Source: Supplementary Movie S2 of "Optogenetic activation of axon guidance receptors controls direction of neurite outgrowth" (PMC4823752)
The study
The authors fuse axon guidance receptors to Arabidopsis CRY2, a protein that clusters under blue light, and test in cultured chick neurons and in living C. elegans what local illumination of a growth cone does.

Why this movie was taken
It is the test in the living animal. It shows one growth cone of a VD motor neuron in an immobilised L2 larva, by confocal microscopy. The worm is an unc-5(e53); unc-6(ev400) double mutant, lacking the guidance cue UNC-6/netrin and the receptor UNC-5. Its GABAergic neurons express PA-UNC-40::Venus (worm DCC homolog UNC-40 fused to CRY2) and mCherry. Red is mCherry, which shows the shape of the growth cone and axon; it does not report signalling. Single panel. Blue circles, when present, mark the area lit with the 488 nm laser (2 s pulses every minute). The printed clock is in minutes, from -9 to 30, about 1 min per frame; negative times should be before illumination. Scale bar 3 µm according to the caption. Body orientation is not stated.

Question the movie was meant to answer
Does local blue light affect the shape or position of the growth cone, and if so how and when?

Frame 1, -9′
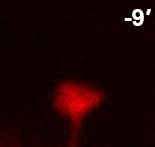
This is the growing tip of a VD motor neuron, a GABAergic cell that normally sends its axon from the ventral nerve cord up the body wall to the dorsal cord. In wild-type worms, ventral UNC-6/netrin helps repel this growth cone dorsally through UNC-5, alone or together with UNC-40. This double mutant lacks both UNC-6 and UNC-5, so the growth cone has lost its main dorsal-ventral guidance signal. UNC-40 can also promote protrusion, and from other work it does so through Rac and actin regulators such as Ena. Clustering PA-UNC-40 through CRY2 could therefore substitute for netrin binding, and lighting one side tests whether local receptor clustering is enough to steer the actin machinery.

No illumination circle is present, so this is the baseline. A slender axon opens into a broad, compact growth cone, with cytoplasmic mCherry strongest near the axon neck, probably because the cone is thickest there. The cone is already asymmetric: a blunt lobe extends to one side, and no filopodia are resolved, although thin ones could hold too little mCherry to see. A later extension on that side must therefore be judged against this pre-existing bias. One frame cannot show whether the cone is advancing, stalled or wandering.

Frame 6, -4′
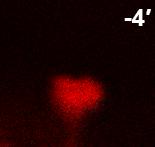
Even without light, the growth cone is spreading while it remodels its edge. Its mCherry footprint grows by about a third between -9′ and -4′, and its leading edge moves forward by roughly a tenth of the cone's own width. The side lobe briefly sharpens into a short finger at -8′, then shortens and broadens. By -5′ to -4′ it has merged into a wide shoulder, leaving a two-lobed leading edge with a shallow notch. Changes within a minute or two fit local actin assembly competing with retrograde flow and retraction, though mCherry shows only the resulting shape. The axon neck blurs at -4′, but much of the enlargement is already present in the sharper frames before it, so focus can explain only part of it.

In other studies, VD growth cones carrying this unc-5(e53) allele are large, overly protrusive and no longer biased dorsally, whereas unc-6(ev400) cones lose the bias without a significant change in protrusion (PMC10464613). A restless, spreading cone with no netrin to favour one side fits that loss of polarity.

This sets the baseline: after illumination, neither reshaping nor forward spreading alone will show a response. It would take sustained, directed extension or displacement toward the lit side.

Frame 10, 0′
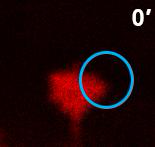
Before the light arrives, the growth cone keeps spreading and protrudes on both sides. At -3′ it pushes a short finger out on the side away from the coming illumination, which broadens into a corner by -2′ to -1′. The opposite side sharpens just as far at -2′, so the cone becomes a triangle with a slightly concave front. By 0′ the far corner has pulled back and blunted while the front has moved ahead. The mCherry footprint is now well over half larger than at -9′, shared about equally between the two sides of the axon: actin-driven protrusion competes among several sites, with no lasting winner but a steady overall gain, though better focus may add a little.

The illumination area now covers one lobe and the space beside and ahead of it. In other systems, CRY2 oligomerises within seconds to a minute of blue light and reverses over minutes, so pulses each minute should keep PA-UNC-40 clustered without netrin. mCherry cannot show that clustering. The lit lobe is no larger than at -1′, and the faint bulge at the front lies mostly outside the circle, in a slightly blurred frame. Neither is yet a light response. Because the cone was already enlarging, the useful measure is a change in balance between the two sides.

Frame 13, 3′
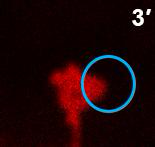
The growth cone is rearranging rather than turning: three minutes of pulsed light have not yet drawn it into the illuminated area. Its first move is away from the light, as the far corner sharpens and reaches farther out at 1′ than at any time before. The lit lobe also sharpens and looks denser at 1′, then blunts again, and by 3′ its tip reaches about as far from the axon as at 0′. From 2′ the unlit side reverses: its flank draws in and the far corner shrinks to a small knob, while the faint bulge at the front becomes a distinct lobe, so the cone now has three lobes. Its base also tapers into a longer, thicker neck.

Loss of the unlit flank could be an early sign of polarisation, if clustered PA-UNC-40 draws limited actin regulators or membrane toward the lit side. But the flank was similarly slender before light, and the front lobe is growing without direct illumination, so spontaneous competition between protrusions explains this equally well. If clustering does act quickly, its effect on the cytoskeleton is not yet visible as net extension.

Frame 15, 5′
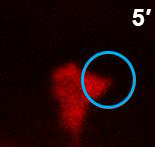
The growth cone now makes its first small protrusion into the illuminated area, though it is not yet a convincing turn. The lit lobe is still blunt at 4′, then tapers to a faint point by 5′, reaching about a tenth of the circle's width farther. Clustered PA-UNC-40 could be promoting actin assembly through Rac and Ena there, but the growth cone made similar short fingers before light, and this point has lasted one frame.

The unlit side does not simply collapse: its knob fills out at 4′, then merges with the front lobe into one rounded edge by 5′. The three-lobed shape at 3′ was therefore transient, and the case for early polarisation is no stronger. The base also swells, widening the former neck into a broad stalk. Cytoplasm may be collecting there, but the axon behind dims, so part of this may be a focus change. The test now is whether the lit point persists and widens.

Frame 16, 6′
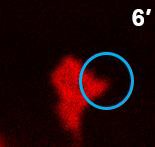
The lit protrusion holds but does not grow, while the growth cone's clearest advance is at its unlit front. The point seen at 5′ is still there at 6′, slightly denser at its tip, so it has outlasted a single frame. It has not widened, however, and reaches no farther from the axon or into the circle, which itself has shifted slightly toward the cone. Meanwhile the rounded front pushes forward by roughly a seventh of the circle's width into a blunt peak, and the far corner sharpens again.

Clustered PA-UNC-40 may be stabilising the lit point against retraction, but one extra minute is within the lifetime of shapes seen before light. The front growth suggests that actin assembly is still active away from the illumination, so the lit side has not suppressed its competitors. The whole cone is also brighter, probably partly from better focus, which could exaggerate the forward gain.

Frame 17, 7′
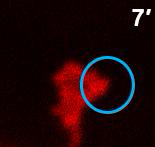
The growth cone shifts its balance slightly toward the illuminated side, but still without net extension there. The lit point fills out into a blunter, broader end that reaches about as far as at 6′, so it has now lasted three frames and begun to widen. Its mCherry stays bright while the cone body dims, suggesting that the lobe is thickening with cytoplasm, although a tilt in focus would look similar.

The unlit front meanwhile pulls back by about a tenth of the circle's width, losing much of its gain at 6′. Clustered PA-UNC-40 could be sustaining actin assembly in the lit lobe while the front loses support, but a one-minute reversal is typical of this cone before light. A new small spike on the unlit flank, near the axon neck, shows that protrusion is not yet confined to the lit side. The circle has moved slightly back toward the axon, so position within it alone is a poor measure of advance.

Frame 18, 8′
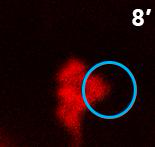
The growth cone loses protrusions on its unlit side without gaining ground on the lit side. The far corner and the small spike near the axon neck both draw in, by roughly a tenth of the circle's width, leaving a smoother unlit edge. The lit tip reaches about as far sideways as at 7′, but the lobe is rounder, dimmer at its end and slightly nearer the axon. The mCherry is now strongest in the cone body, which weakens my suggestion at 7′ that cytoplasm was filling the lit lobe; focus could explain both frames.

Withdrawal of the unlit edge is what polarisation would look like if clustered PA-UNC-40 were drawing actin regulators away from it, or if contractility rose there. However, the same flank drew in by 3′ and then recovered, and the unlit front has edged forward again. The useful test is whether this flank stays quiet while the lit lobe, now in its fourth frame, extends.

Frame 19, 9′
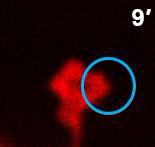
The growth cone sends a new protrusion out of its unlit side, so it is still not polarised toward the light. The flank that smoothed at 8′ pushes into a broad, mCherry-rich corner, about a seventh of the circle's width farther out, while the cone narrows just behind it. The flank has therefore failed the test of staying quiet, and its withdrawal at 8′ now looks like another turn of spontaneous protrusion and retraction.

The lit lobe reaches no farther sideways, but its end is fuller and brighter, and it has shifted slightly forward. Clustered PA-UNC-40 may be keeping it from retracting, though probably without enough actin assembly to drive extension or suppress the opposite side. mCherry is now stronger in both side lobes than in a dim patch in the middle of the cone, which could mean cytoplasm has moved outward or the centre has thinned; a focus change could contribute.

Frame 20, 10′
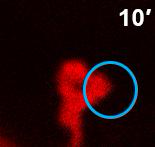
The growth cone loses its unlit corner within a minute of making it, so its only side lobe now lies in the light. The flank draws in by about a sixth of the circle's width, leaving a nearly straight edge from front to stalk. The lit lobe changes little in this minute, its tip moving only marginally farther out, but it has grown by small steps: its outer part now covers about twice the area it did at 0′. Its tip lies about a tenth of the circle's width farther out, and its forward edge has also advanced. Asymmetry toward the light therefore comes from both sides, through abrupt unlit retraction and slow lit growth.

Clustered PA-UNC-40 may be feeding the lit lobe while unsupported protrusions collapse, but this flank has already withdrawn and recovered twice, so persistence still matters more than the present shape. The cone was also enlarging before light. The unlit front remains active, rounding into a broader lobe without advancing.

The mCherry-poor patch persists, now smaller and darker between the front and lit lobes. That makes focus alone less likely: the cone is probably thin there, or an organelle excludes the cytoplasmic marker.

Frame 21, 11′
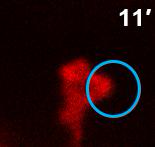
The growth cone shifts its bulk toward the illuminated side, as its unlit flank draws in behind the front and its middle thins. Between the front and the stalk the unlit edge indents by about a tenth of the circle's width, so the lit side now holds more of the cone's mCherry than the unlit side does, reversing the baseline balance. The lit lobe stays bright to a blunt tip, but moves outward only a few hundredths of the circle's width, little more than the axon shifts, so there is still no clear sideways extension. The circle has moved outward more than the lobe, leaving slightly less of the cone lit.

The unlit front widens. It regrows a small corner on the far side, while its forward peak leans toward the lit side. Clustered PA-UNC-40 could bias the lean and the flank's retreat, but the new corner shows that protrusion still starts away from the light.

The small mCherry-poor patch at 10′ is now part of a broad dim zone, making a single organelle less likely. Cytoplasm may have moved into the lobes, but the stalk and axon dim too, so a tilt in focus probably contributes.

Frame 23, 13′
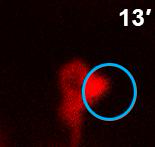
The growth cone concentrates its mCherry in the illuminated lobe, the strongest contrast yet with the unlit body, but the lobe contracts rather than extends. It tapers slightly farther at 12′, then shortens by about an eighth of the circle's width by 13′, ending slightly closer to the cone body than at 11′, and its outer part covers about a quarter less area. Its peak brightens as its outline shrinks, while the total mCherry on the lit side hardly changes. Because soluble mCherry diffuses through a small cone within seconds, the lobe has probably rounded up into a thicker shape holding the same cytoplasm. Clustered PA-UNC-40 could be helping to hold that volume there, although one frame of lobe brightening and body dimming also fits a focus tilt.

The unlit side stops making distinct protrusions: the small corner is absorbed into a rounded front, the indentation behind it fills in, and the outline becomes smooth. This is not yet withdrawal, as the unlit edge lies about where it did.

The mCherry-poor patch reappears within a body that had brightened at 12′, so I was too quick at 11′ to discount an organelle or a persistent thin spot.

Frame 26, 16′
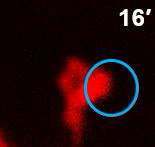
The growth cone is shifting more of its volume toward the illuminated side, though its tip has barely advanced. The lit lobe stays the brightest part of the cell throughout. It rounds up by 15′, then broadens by 16′, when a continuous mCherry-rich band joins it to the stalk. That persistence makes a one-frame focus tilt less likely than I suggested at 13′, but a neighbouring structure also brightens at 16′, so part of the final gain is probably focus. The lobe's reach grows by only about a twentieth of the circle's width, partly matched by axon drift.

On the unlit side, the rear of the cone narrows by about a tenth of the circle's width, but the front sharpens and a pointed corner returns at 16′. Clustered PA-UNC-40 may be widening the lit protrusion and letting cytoplasm fill it, without silencing competitors.

The mCherry-poor patch now persists through several shape changes, favouring an organelle or stable thin spot over fluctuating thickness.

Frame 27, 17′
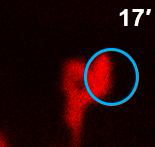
The growth cone makes its largest single-minute extension on the illuminated side, but forward along its own axis rather than farther out sideways. The round lit lobe stretches into an upright finger, its leading end moving ahead by more than a quarter of the circle's width while its outer edge stays put. The axon barely shifts, so drift does not explain this, and the lit lobe now leads the unlit front for the first time. About half of the cone's mCherry lies on the lit side, against roughly a quarter before light.

Clustered PA-UNC-40 is probably helping to turn the volume built up there into actin-driven advance. However, the circle has also moved forward, by about a fifth of its width, and the new tip lies about a sixth of that width beyond its 16′ outline. I cannot tell whether light preceded the growth or was re-aimed to follow it.

On the unlit side, the pointed corner retracts by just under a tenth of the circle's width and the front flattens. That fits protrusion shifting toward the light, but this corner has repeatedly recovered, so the new finger must persist to count as a response.

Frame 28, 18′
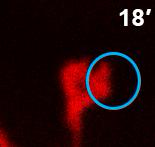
The growth cone gives back about two-thirds of its new lit-side finger, so the length seen at 17′ has not held. Its leading end draws back by nearly a fifth of the circle's width, ending just behind the unlit front, while its outer edge stays almost in place. Enough remains to keep the lobe longer than at 16′, fitting a protrusion in which actin assembly briefly outpaced retrograde flow and then fell behind. Clustered PA-UNC-40 may favour such bursts without yet stabilising them.

The lit lobe loses the strong mCherry it had held since 13′, and the unlit body becomes brighter. Cytoplasm may have flowed back as the finger thinned, but a focus tilt could produce the same exchange and hide a faint tip. The unlit edge also bulges outward slightly, so it is not withdrawing. The circle moves back along with the tip, which again suggests that the illumination may be following the cone rather than purely leading it.

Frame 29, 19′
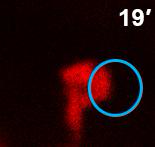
The growth cone loses the separate lit-side finger, merging it with the front into one continuous leading edge. The finger's end draws back only slightly more, by about a twentieth of the circle's width, and the cleft beside it fills in, while the outer edge stays put. Most of the 17′ length is therefore gone, but not all of the gain: the lit lobe still reaches slightly farther forward than at 16′ and covers a little more area. The burst has left the cone's bulk farther toward the light than it was before it.

The front itself now peaks nearer the lit lobe, just outside the circle, as its far shoulder slopes back. Clustered PA-UNC-40 could be biasing actin assembly toward that side, with membrane spreading between the two protrusions, but a similar lean at 11′ did not last. The unlit side also sharpens into a corner while the flank behind it narrows, so competing protrusion continues there.

The mCherry-poor patch blurs into a wider dim zone, but the axon and a neighbouring structure dim too, so focus probably contributes. The circle again shifts back with the lobe's end.

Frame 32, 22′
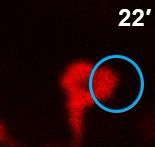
The growth cone extends its illuminated lobe sideways into the lit area, in the direction expected if clustered PA-UNC-40 attracts it. The lobe holds its place at 20′, moves outward mostly with the axon and circle at 21′, then pushes to a blunt point at 22′. Its edge ends about an eighth of the circle's width farther out than at 19′, or just under a tenth after axon drift. The circle shifts less sideways in that last minute, so re-aiming does not explain the gain. This is not new ground: measured from the axon, the lobe reached about as far at 12′, but then as a narrow taper and now as a much broader lobe. Local actin assembly has probably begun to outpace retraction along a wider edge, but the final step is one frame old, and a brighter axon and neighbouring structure suggest better focus.

The unlit side remodels without withdrawing: its sharp corner squares off, then rounds into a broad dome separated from the lit lobe by a shallow cleft. Competing protrusion therefore persists, making this extension rather than turning. The mCherry-poor patch returns between the two lobes, so at 19′ it was probably only blurred.

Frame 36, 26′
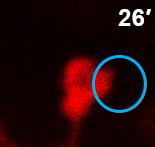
The growth cone does not hold its lit-side extension, and instead gathers volume at its base, away from the light. The lit lobe sends out a faint forward corner at 23′, fills out again at 24′, then shrinks, so by 26′ its edge has lost about a tenth of the circle's width, roughly the whole gain at 22′. The axon barely shifts and the circle moves slightly outward, so neither drift nor re-aiming explains the loss. Clustered PA-UNC-40 may provoke bursts of actin-driven protrusion that adhesion does not secure against retrograde flow.

The unlit front flank draws in slightly, but its bulge slips rearward at 23′, and a small corner at the base at 25′ becomes an mCherry-rich swelling by 26′. Cytoplasm has probably been pushed back there by contraction or flow, although the dimmer axon suggests some focus change. The cone is redistributing its volume, not turning toward the light.

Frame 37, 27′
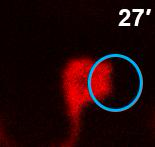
The growth cone empties the swelling at its base and shifts volume back toward its leading edge, much of it into the illuminated lobe. The base narrows by nearly half, to a taper running into the stalk, while the lit lobe fills with mCherry and squares off, its front corner advancing by roughly a seventh of the circle's width. Its outer edge stays put, so the lobe is broadening along the cone's axis rather than reaching deeper into the light. The circle has moved toward the cone, which exaggerates how much of it the lobe now fills.

Clustered PA-UNC-40 may be restarting actin assembly along the lit edge, with cytoplasm flowing in behind it; the brighter axon suggests that better focus also helps. The unlit flank bulges slightly outward, so it is not withdrawing. The basal swelling I read at 26′ as redistribution away from the light was therefore transient, and this rebound must outlast it to count as a response.

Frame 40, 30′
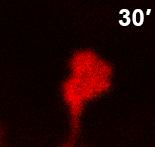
The growth cone finishes by narrowing its leading edge and pushing it forward on the side that has been illuminated, while the bulk of the cone keeps its place. The far shoulder begins to slope back at 28′, continues through 29′, and by 30′ has drawn in enough to leave a notch, while the front pushes ahead by about a sixth of the circle's width, centred further toward the lit side. The axon barely moves, so the front's lean is real. The lit lobe stays broad, so the 27′ rebound has largely lasted, but its outer edge gains nothing sideways. The unlit base bulges again, so the cone as a whole shifts no farther toward the light in these minutes.

Clustered PA-UNC-40 may have biased where actin-driven protrusion survives, letting unsupported membrane retract. The final forward push appears in one frame. The circle is gone at 30′, though clusters would probably persist for minutes. Overall, the displacement toward the light is sustained even though individual protrusions come and go: since 17′ the cone's centre has stayed about a sixth to a fifth of the circle's width nearer the lit side than before light, when it wandered only a few hundredths. One cone, with only nine minutes of baseline, still cannot prove that light caused it.

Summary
A VD growth cone normally uses netrin and its receptors to climb dorsally. This double mutant lacks UNC-6 and UNC-5, so light-clustered PA-UNC-40 tests whether local receptor assembly can bias protrusion. From other work, UNC-40 promotes protrusion through Rac, Enabled and Arp2/3 (PMC5597259), but mCherry shows only shape.

Before light (-9′ to about 0′), the cone remodelled its edge every minute or two and spread forward, its footprint growing by over half, without favouring a side. Forward advance was mostly complete by 6′, and the base stretched into a thick stalk. The side-to-side balance changed little until 9′. From 10′ to 17′ the unlit edge withdrew while the lit lobe enlarged, ending with a forward burst at 17′. Later bursts receded partly, and the lobe broadened again at 27′, but the shift held to 30′. By then the front peak lay about a quarter of a circle width nearer the lit side than at 0′, and the stalk had narrowed into a compact neck.

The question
Yes for displacement toward the light; its cause is unproven. The cone's centre wandered only a few hundredths of the circle's width before light, then moved a sixth to a fifth toward the lit side by 17′ and stayed there, with the axon nearly fixed. The lit side's share of mCherry rose from about a quarter to nearly half. Both sides contributed: the unlit half lost about half its area, while the outer lit lobe grew more than two-fold, mostly forward along the cone's axis. The lit edge moved outward only about a tenth of the circle's width after 0′. The response is gradual, starting about ten minutes into illumination. One restless cone, a short baseline, a pre-existing lobe, a circle that moved with the cone and no light-off control leave cause open. In Movie S3, an anvil-shaped cone barely advanced when lit at its leading face, then sent a thin process into the light about 24 minutes after the circle moved to one end. But its unlit end had earlier extended and retracted by about as much.

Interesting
First, lit growth and unlit withdrawal occur together (10′ to 17′), with total footprint changing modestly. Clustered UNC-40 might draw limited actin regulators or membrane across, or raise contractility opposite. Fairly sure of the shift, unsure of cause. Image F-actin and myosin, switch the lit side, and compare mCherry alone or a signalling-dead PA-UNC-40.

Second, lit-lobe growth comes in bursts roughly five minutes apart (12′, 17′, 22′, 27′) that recede only in part, so the bias accumulates. Receptor clusters may favour protrusion while adhesion secures a fraction of it. The timing is low confidence, as few events could be chance. Track many cones at faster frame rates with actin and adhesion markers, with and without light.

Third, an mCherry-poor patch recurs between the front and lit lobes (10′, 18′, 21′). It could be an organelle, a thin spot or a gap between lobes. I am moderately sure it is real, since the drawn circle lies beside it in most frames and it is not distinct at 30′, when the circle is gone. Use z-stacks with membrane and organelle markers.

